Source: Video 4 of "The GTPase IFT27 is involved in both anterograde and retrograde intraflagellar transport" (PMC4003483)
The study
The authors examine IFT27, a Rab-like protein of the IFT-B complex, in the procyclic form of the parasite Trypanosoma brucei. Intraflagellar transport (IFT) moves protein complexes along the flagellum. They deplete IFT27 by tetracycline-inducible RNAi and express RNAi-resistant versions, normal or with point mutations intended to lock the protein in its GTP- or GDP-bound state.

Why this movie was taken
To follow the T19N version, predicted to be GDP-locked (inactive), fused to YFP. Grey signal is YFP fluorescence in live cells, by time-lapse epifluorescence at room temperature, one frame per 250 ms for 30 s. The caption covers non-induced cells (endogenous untagged IFT27 still present) and cells induced for 3 days (endogenous IFT27 depleted). The first and last frames show different fields, so the clips probably run one after the other; the frames shown carry no condition label, clock or scale bar, so their order is unsure.

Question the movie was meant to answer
Where in the cell is the T19N protein found, does it move, and does this depend on endogenous IFT27?

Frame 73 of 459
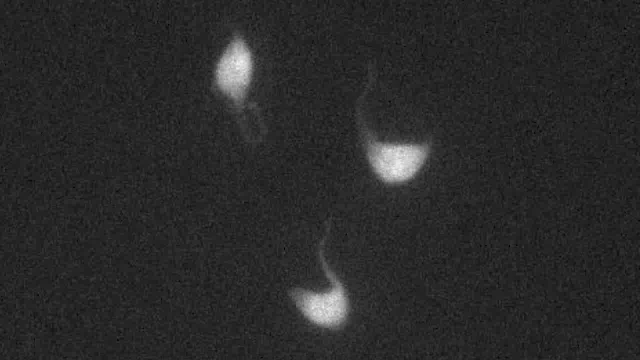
*Trypanosoma brucei* carries a single flagellum, which emerges near the posterior end and normally runs attached along the cell body. It is built and maintained by IFT: trains of IFT-A and IFT-B complexes assemble at the flagellar base, kinesin-2 carries them to the tip, and dynein returns them. IFT27, a small GTPase, is known from other work to pair with IFT25 within IFT-B. This experiment asks whether T19N, designed to hold IFT27 in its GDP-bound state, still lets the protein enter the flagellum and ride the trains, with and without the endogenous protein. An opening title labels the first cells "Non induced", so their endogenous IFT27 is still present.

In these three live cells, most of the T19N-YFP sits in the cell body, filling it fairly evenly, as expected of a soluble pool. Only a weak, continuous signal marks the thin extensions, probably flagella, perhaps with some tapering anterior cytoplasm; one is looped. I see neither the bright spot at the base nor the train-like spots that normal IFT27-YFP shows in the companion movie, where the basal spot stands out even from a bright body. The mutant is therefore probably poorly loaded onto IFT, with the faint flagellar signal possibly reflecting diffusion. The compact bodies cannot be due to IFT27 loss unless the RNAi leaks, and one frame cannot show movement.

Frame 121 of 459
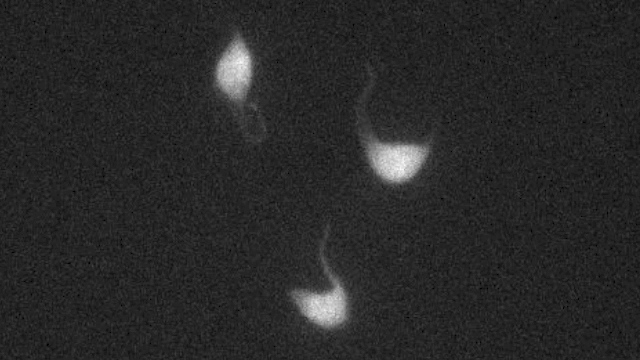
T19N-YFP shows no visible transport during this interval. The soluble pool stays in the cell bodies, and the faint flagellar signal remains continuous, with no spot that travels toward the tip or back in any of the successive images. The looped flagellum carries one slightly brighter place, where the far end of the loop returns next to the cell body. It is there throughout and does not move, so it is not a train; it is more likely an overlap, a sharp bend, or a little protein at the curled-back tip. Functional IFT proteins in trypanosomes run both ways at micrometres per second (about 2.4 outward and 5.6 back for IFT52 at 27 °C; PMC4015504), so trains carrying much T19N should have kept changing the pattern along these flagella. A steady, even signal fits protein diffusing in and out at balance, or glow from adjoining cytoplasm. This supports poor loading onto IFT, although very dim trains could be lost in the noise.

The cells and flagella hold their shapes, so movement is not blurring trains out. That stillness could come from mounting or impaired motility. The signal also can't tell us whether IFT itself has stopped, since trains lacking T19N-YFP would be invisible here.

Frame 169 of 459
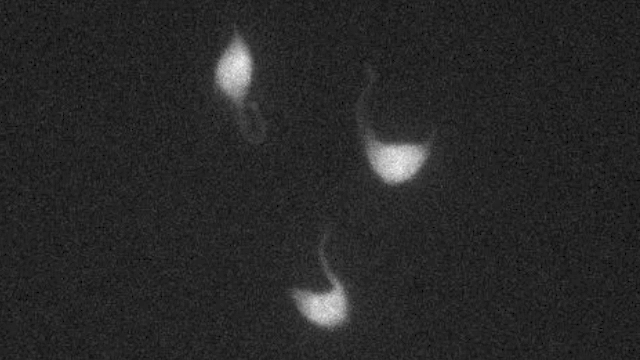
The distribution of T19N-YFP is still at a steady state: the cell bodies keep their large soluble pool, and the flagella show the same weak, continuous signal. No spot appears at one position and then further along, in either direction, and no protein visibly builds up at a tip. A protein carried out by kinesin-2 but poorly returned by dynein would be expected to collect in the flagellum or at its tip. The lack of build-up therefore argues, weakly over so short a time, for poor entry or loading rather than failed return.

The slightly brighter place at the returning end of the looped flagellum stays where it was, at about the same strength. It could be the flagellum curling back or overlapping itself, so I would not call it a basal pool or a train. Sparse or dim trains could still be missed.

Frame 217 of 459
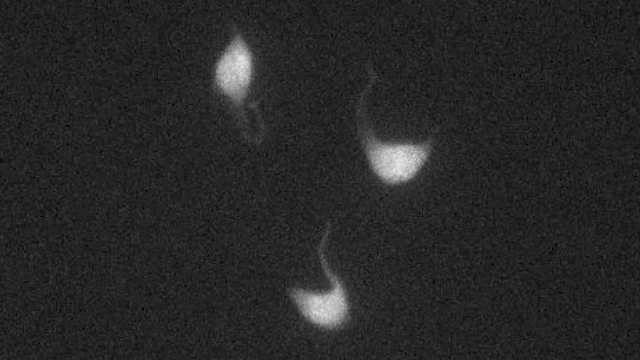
T19N-YFP keeps the same distribution: the cell bodies hold the large soluble pool and the flagella only a weak, continuous signal. Nothing here suggests that the mutant is being recruited to the flagellar base or gradually loaded onto trains. No flagellum shows discrete train-like spots, and no spot moves along a flagellum from one image to the next, which still favours poor loading. In the companion movie of normal IFT27-YFP, recorded and shown in the same way, trains are easily followed from image to image, so transport of this kind would not have slipped between the images.

On the looped flagellum, the faint brightening holds its place where the loop curves back toward the body. A train would move on, so this is probably an overlap or bend. It could also be the curled-back tip with a little protein, but the other two flagella show no such tip enrichment. These cells are non-induced, so the missing transport occurs while endogenous IFT27 is still present; whether it also depends on that protein remains open.

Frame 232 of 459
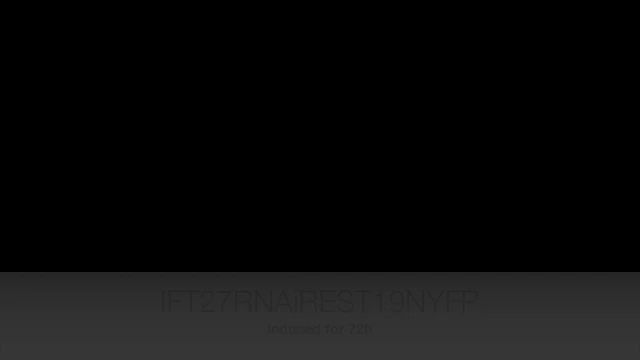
T19N-YFP stays mainly in the cell bodies to the end of this clip, losing only about 2% of its signal over it. The flagella keep their faint, continuous signal, and the weak spot on the loop stays put, as an overlap or bend would. No track appears along any of the three flagella over the whole clip; regular outward trains carrying about a third of the flagellar signal should have shown, so T19N is largely or wholly missing from moving trains, although weaker ones could be missed.

A title is now fading in, announcing cells "induced for 72h", so the non-induced clip is over. The flagella just seen were presumably built by IFT using the normal protein, while T19N stayed off the trains. A cytoplasmic pool alone is not abnormal: in *Chlamydomonas*, most IFT25 and IFT27 in the cell body is not integrated into IFT-B (PMC2671599). What stands out here is the lack of a basal spot and of trains. Two explanations remain: T19N may be intrinsically unable to join IFT-B, or endogenous IFT27 may outcompete it for its partner IFT25 and a place in the complex.

Depletion may help to separate these. If competition is the cause, T19N should appear at the flagellar base and on moving trains; if the defect is intrinsic, it should stay cytoplasmic, and new flagella may fail to grow properly.

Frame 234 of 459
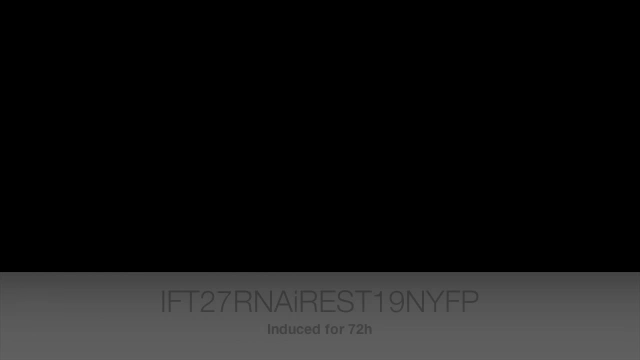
No cells are visible in this interval, only the title, so T19N-YFP's behaviour after depletion is still unseen. The title, now fully legible, gives the condition for the cells that follow: T19N-YFP in the IFT27 RNAi background, induced for 72 h.

That duration matters biologically. Procyclic trypanosomes typically divide about every half day and build a new flagellum each cycle while keeping the old one. After 72 h, most flagella should therefore have been assembled while endogenous IFT27 was falling or scarce. T19N, being RNAi-resistant, should remain as the main IFT27 present.

Flagellar length will therefore be informative alongside T19N's location. In other trypanosome studies, loss of most IFT-B proteins prevents flagellum growth, whereas blocking retrograde transport leaves short flagella filled with IFT material. A review lists IFT27, although it belongs to IFT-B, with the retrograde group in trypanosomes (PMC4015504). T19N-YFP may not reveal such a build-up if it cannot bind the complex. A long flagellum would not by itself prove working IFT, because old flagella can persist in trypanosomes after IFT stops (PMC4518620).

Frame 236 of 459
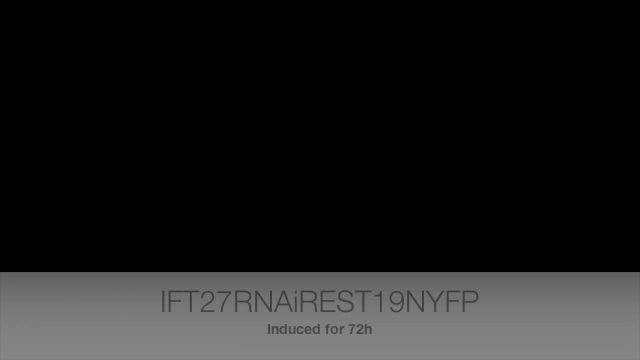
No trypanosomes are in view during this interval, only the title for the 72 h induced cells, so the movie still says nothing about how T19N-YFP behaves once endogenous IFT27 is depleted.

One refinement to my earlier prediction: depletion may not separate the two explanations as cleanly as I suggested. T19N moving on trains after depletion would point to competition. A cytoplasmic T19N would be harder to read, because if loss of working IFT27 disrupts IFT itself, the mutant would have few or no normal trains to join. The non-induced cells would then be the better test of loading, since their endogenous IFT27 presumably keeps transport running, although competition remains possible there.

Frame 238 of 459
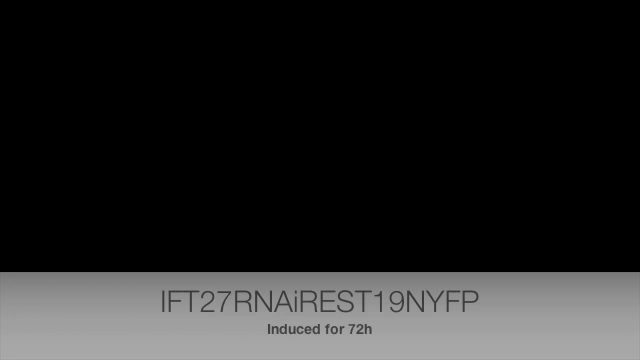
No trypanosomes are in view in this interval, only the title for the 72 h induced cells, so it adds no evidence about where T19N-YFP goes or whether it moves once endogenous IFT27 is depleted. The three non-induced cells remain the only ones seen, and their mainly cytoplasmic T19N still points to poor loading onto IFT trains, by an intrinsic defect or by competition.

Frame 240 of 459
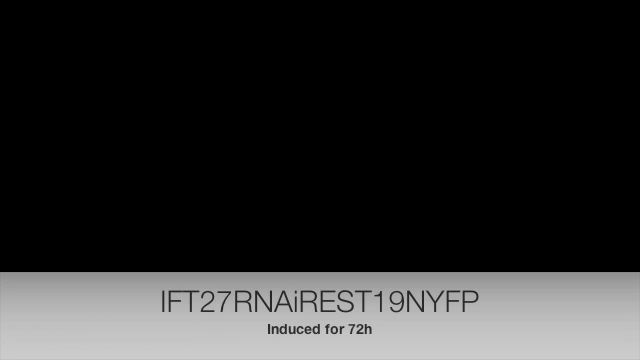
No trypanosomes are in view during this interval, only the title for the 72 h induced cells, so T19N-YFP's location and movement after depletion of endogenous IFT27 remain unseen. The choice between an intrinsic loading defect and competition with the endogenous protein is therefore where it was.

One caution for reading the induced cells: RNAi depletion is rarely complete, and the title states only how long it was induced, not how much endogenous IFT27 remains. If T19N still fails to join trains, competition from a small residual pool would be an unlikely but possible explanation. A shortened flagellum on those cells would suggest that depletion was effective and that T19N cannot replace the normal protein.

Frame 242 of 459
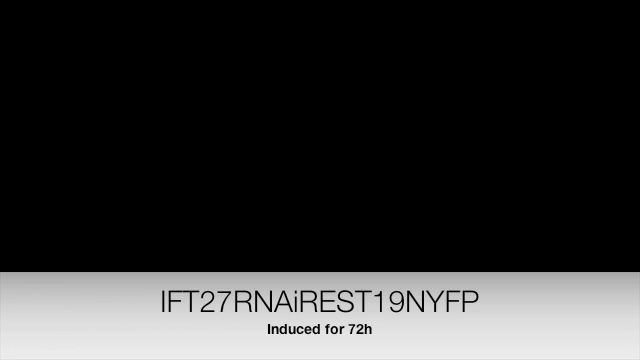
No trypanosomes are in view in this interval, only the title for the 72 h induced cells, so there is still no evidence on whether T19N-YFP enters the flagellum or moves once endogenous IFT27 is depleted. What the movie has shown remains limited to the three non-induced cells, where T19N stayed mainly in the cytoplasm, and both an intrinsic loading defect and competition with the normal protein remain possible.

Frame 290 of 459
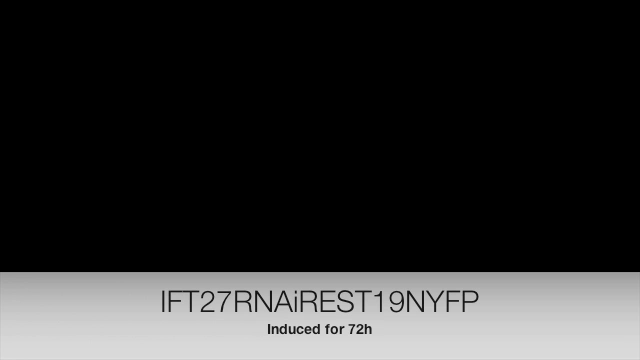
No trypanosomes are in view at either end of this interval, only the title for the 72 h induced cells, so there is still no evidence on where T19N-YFP goes or whether it moves once endogenous IFT27 is depleted. The title's long hold is editing time, not time in the cells' life, and says nothing about how IFT or the flagellum responds to the loss.

The comparison therefore still rests on one side: the non-induced cells, where T19N stayed mainly cytoplasmic. An intrinsic failure to load onto IFT-B and competition from the normal protein both remain possible.

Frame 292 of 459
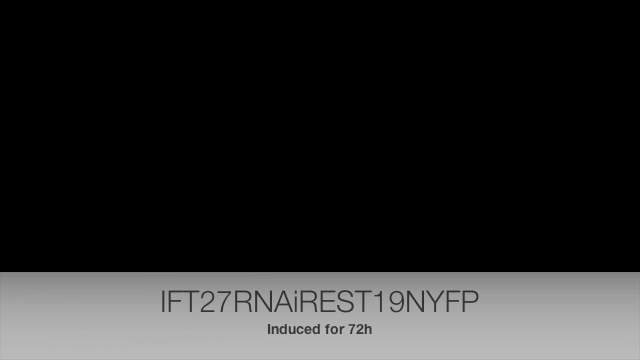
No trypanosomes are in view yet. The title for the 72 h induced cells is fading, so the depleted cells probably follow next, but this interval adds no evidence on where T19N-YFP goes or whether it moves without endogenous IFT27. The fade is editing and does not report any change in YFP signal.

The reading therefore still rests on the three non-induced cells, where T19N stayed mainly in the cytoplasm. In the induced cells, the useful signs will be whether T19N-YFP gathers at the flagellar base or in moving spots, and whether a flagellum of normal length is present at all. If the flagella are too short to see, the absence of moving T19N would say little about loading, but would suggest that the mutant cannot replace the normal protein.

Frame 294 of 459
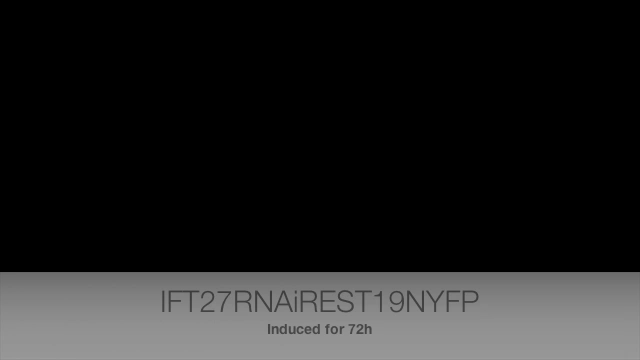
No trypanosomes are in view yet; the title for the 72 h induced cells is still fading, so T19N-YFP's location and movement after depletion of endogenous IFT27 remain unseen. The fading is an edit and reports nothing about YFP level or IFT.

The evidence is still the three non-induced cells, where T19N stayed mainly in the cytoplasm, leaving both an intrinsic loading defect and competition with the normal protein possible.

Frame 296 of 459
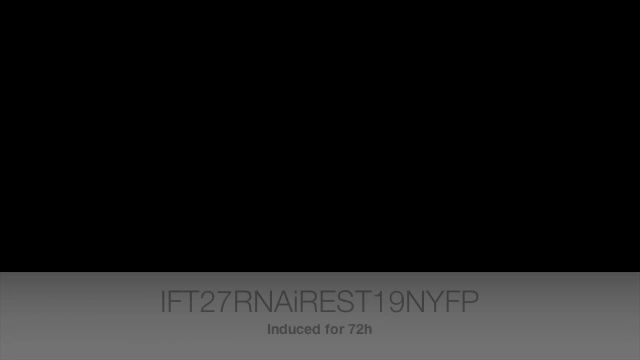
No trypanosomes are in view yet; only the title for the 72 h induced cells is on screen, still fading, so this interval says nothing about where T19N-YFP goes or whether it moves once endogenous IFT27 is depleted. The dimming is an edit, not a loss of YFP.

The evidence remains the three non-induced cells, in which T19N stayed mainly in the cytoplasm, so an intrinsic failure to load onto IFT-B and competition from the normal protein are both still possible.

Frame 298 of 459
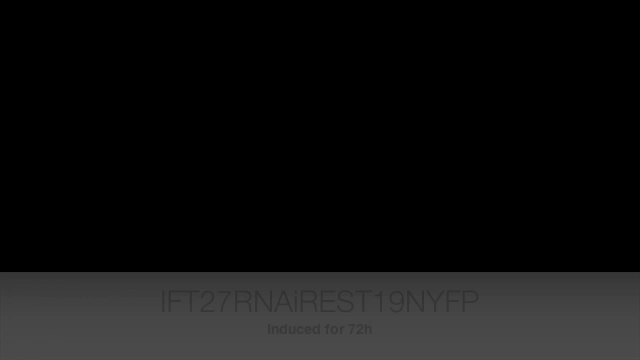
No trypanosomes are in view in this interval; the title for the 72 h induced cells has nearly faded out, which is editing and says nothing about YFP level or IFT. Where T19N-YFP goes, and whether it moves once endogenous IFT27 is depleted, is therefore still unseen.

The evidence remains the three non-induced cells, where T19N stayed mainly in the cytoplasm. That pattern fits poor loading onto IFT-B, either because the mutant cannot join the complex or because the normal protein outcompetes it, and only the induced cells can help to separate these.

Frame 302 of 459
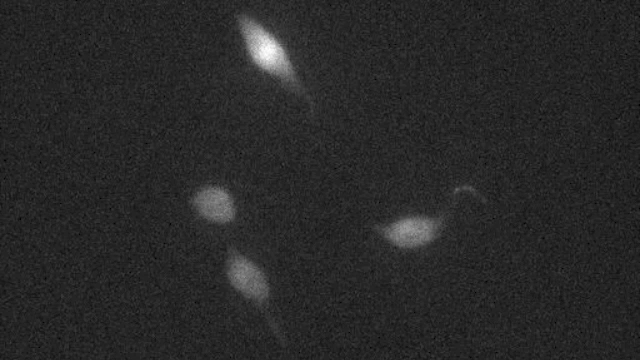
In these cells, presumably the 72 h induced ones, T19N-YFP still fills the cell bodies as a soluble pool even though endogenous IFT27 should be depleted. I see no distinct spot at the flagellar base and no train-like spots, so removing the competitor has not visibly recruited the mutant. That favours an intrinsic loading defect, with the earlier caveat that IFT itself may be failing. One frame cannot show movement.

Three of the four cells carry a thin, weakly labelled extension, probably a flagellum; the hooked outer part of one stands out from its faint connection to the body, perhaps through focus or curvature. The fourth is rounded with no visible flagellum, as expected if T19N cannot support flagellum assembly, although orientation or focus could hide one. The flagellated cells may have inherited old flagella, been chosen for imaging, or retained some IFT27. The brightest cell probably expresses more T19N or is thicker.

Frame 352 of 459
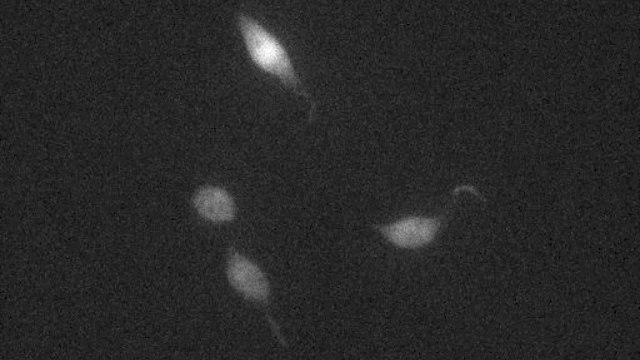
T19N-YFP remains a soluble, cell-body protein in the presumably depleted cells. It forms no clear spot at the flagellar base, and no spot moves along the three thin extensions in any of the successive images. In the companion movies, normal IFT27-YFP and the Q67L version form bright basal spots and trains that can be followed from image to image, also after 72 h of induction, so similar transport should have been visible here. The pattern matches the non-induced cells, so competition from endogenous IFT27 looks less likely to be the main reason for poor loading, although impaired IFT after depletion remains an alternative.

The three extensions keep their shapes. The hooked flagellum's signal is fainter where it leaves the body and stronger along its outer arch, and this pattern stays fixed, which fits focus or curvature rather than transport. Small changes in the faint link are no larger than the noise. The rounded cell still shows no flagellum, consistent with failed assembly but not proof of it.

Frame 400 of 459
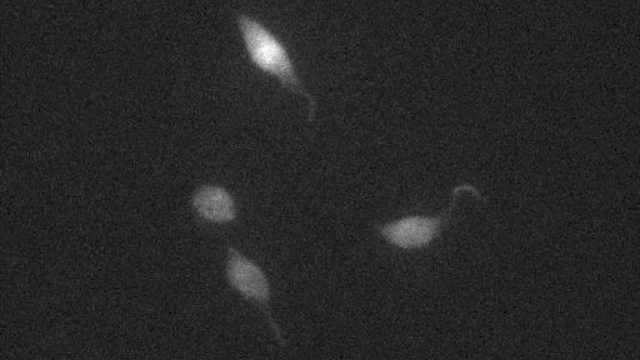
T19N-YFP holds the same steady state in the presumably depleted cells: a large soluble pool in the bodies, a weak signal along three thin extensions, and no distinct basal spot, moving train-like spot or growing tip deposit. This again favours poor loading onto IFT-B over competition, though failing IFT after depletion would look the same.

The hooked flagellum stays faintly but continuously joined to its body. Its outer part lies well away from the cytoplasm, so glow from the body cannot explain that signal; a little T19N probably enters there, unless it is autofluorescence. The brightest cell, despite a body signal about 1.5 times higher, has a flagellum no brighter than the hooked one. Different focus, shape and cell thickness could explain that mismatch, so it does not show that entry is restricted.

The rounded cell still shows no flagellum, and the visible flagella barely change shape.

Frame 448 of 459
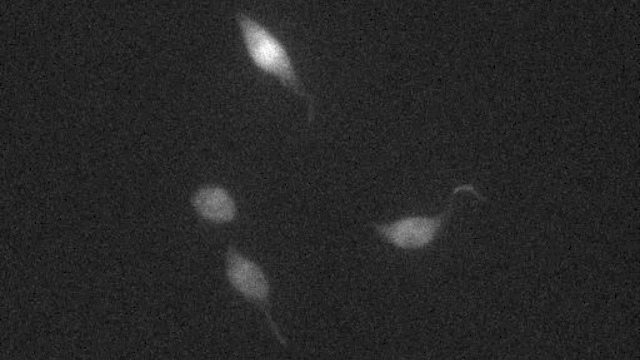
T19N-YFP stays a soluble, mainly cell-body protein in the presumably depleted cells nearly to the end of the clip. No distinct spot appears at a flagellar base, and none travels along the three extensions. The brighter arch of the hooked flagellum keeps its place and its faint link to the body stays steady, as expected from curvature or focus rather than a passing train.

Taken with the similar pattern in the non-induced cells, this makes an intrinsic loading defect likelier than competition. IFT27 probably needs its GTP-bound form to join IFT-B. The even signal argues against gross aggregation of T19N, but milder misfolding, or YFP cut from the fusion, could also leave a diffuse pool.

The rounded cell still shows no flagellum, so failed assembly remains possible but unproven. The three flagella that are present do not show that IFT is still running, since old trypanosome flagella can persist after it stops (PMC4518620). Whether IFT itself still runs here would need another IFT marker.

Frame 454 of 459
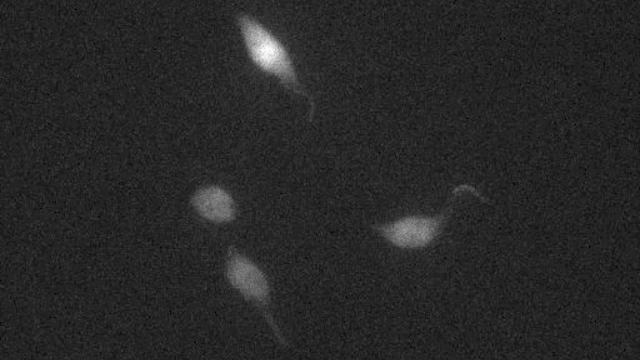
T19N-YFP stays where it was as the clip nears its end: mainly soluble in the cell bodies of the presumably depleted cells, weak and continuous along the three probable flagella. The arch of the hooked flagellum and the curved flagellum of the brightest cell look the same within the noise, and no spot separates from the arch, moves toward a tip or collects there. Over the whole clip the bodies lose only 2–3% of their signal and no flagellum shows a moving train, although regular trains carrying about a third of the flagellar signal should have shown.

Depletion has therefore not visibly drawn the mutant onto trains, which still favours an intrinsic loading defect, probably because IFT27 must bind GTP to join IFT-B. Impaired IFT remains an alternative in these cells, though it is less likely to explain the similar pattern in the non-induced ones. The rounded cell still shows no flagellum, leaving its cause unresolved.

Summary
IFT trains of IFT-A and IFT-B complexes carry material to the flagellar tip by kinesin-2 and back by dynein, and IFT27 normally belongs to IFT-B. The movie shows two titled fields. Each clip holds only about 28 distinct images, not the 120 expected from 30 s at one per 250 ms, so video frames cannot be converted reliably to seconds.

A title labels the first cells "Non induced" (frames 2–71). In frames 73–229, three trypanosomes keep T19N-YFP mainly in the cell body, with a weak, continuous signal along thin extensions that are probably flagella. The mutant forms no distinct spot at the flagellar base and no moving spots. One slightly brighter place, where a looped flagellum curls back to the body, stays fixed.

A second title (legible by frame 234, fading from 290) announces cells induced for 72 h. In frames 302–459, the four cells that follow keep the same pattern: three have a weakly labelled extension and one is rounded with none visible. T19N-YFP thus stays a mainly soluble pool at steady state. Lack of the GTP-bound form probably prevents it from joining IFT-B, although misfolding is also possible.

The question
The movie largely answers this. T19N-YFP is found mainly in the cell body, at most weakly in the flagellum, and shows no IFT movement in any of the six flagella (frames 73–229 and 302–459). In the companion movies, normal IFT27-YFP and the Q67L version show bright basal spots, and moving trains can be followed at the same sampling. Regular T19N trains carrying about a third of the flagellar signal should have been seen; dimmer or rare ones could be missed. The pattern is the same with and without induction, so location does not depend strongly on endogenous IFT27, and competition is unlikely to be the main cause. The movie does not show how far IFT27 was depleted, and without an IFT marker failed loading cannot be separated from failing IFT in the induced cells.

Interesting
1. The rounded cell in the induced clip shows no flagellum (frames 302–459). T19N may fail to support flagellum assembly; low confidence, since focus or orientation could hide one, and the flagella still present may be old ones that outlast IFT (PMC4518620). Axoneme staining and counts of flagellated cells over the days of induction, compared with cells rescued by normal IFT27, would test this.

2. The hooked flagellum carries weak, steady signal well away from its body (frames 302–459). Some T19N probably enters without trains, by diffusion; moderate to low confidence, because autofluorescence or free YFP could contribute. Untagged controls, photobleaching of the flagellum and a western blot for cleaved YFP would separate these.

3. T19N-YFP fills the bodies without the clear dark, nucleus-like area seen in some cells of the normal IFT27-YFP and Q67L movies. Unbound T19N or free YFP may be small enough to enter the nucleus, whereas the normal fusion is kept out by its partners; this is a guess with very low confidence, since thick, bright bodies could mask the nucleus. A DNA stain with confocal imaging would test it. The crescent-shaped bodies of two non-induced cells are not peculiar to T19N, because an induced cell with normal IFT27-YFP has the same shape.

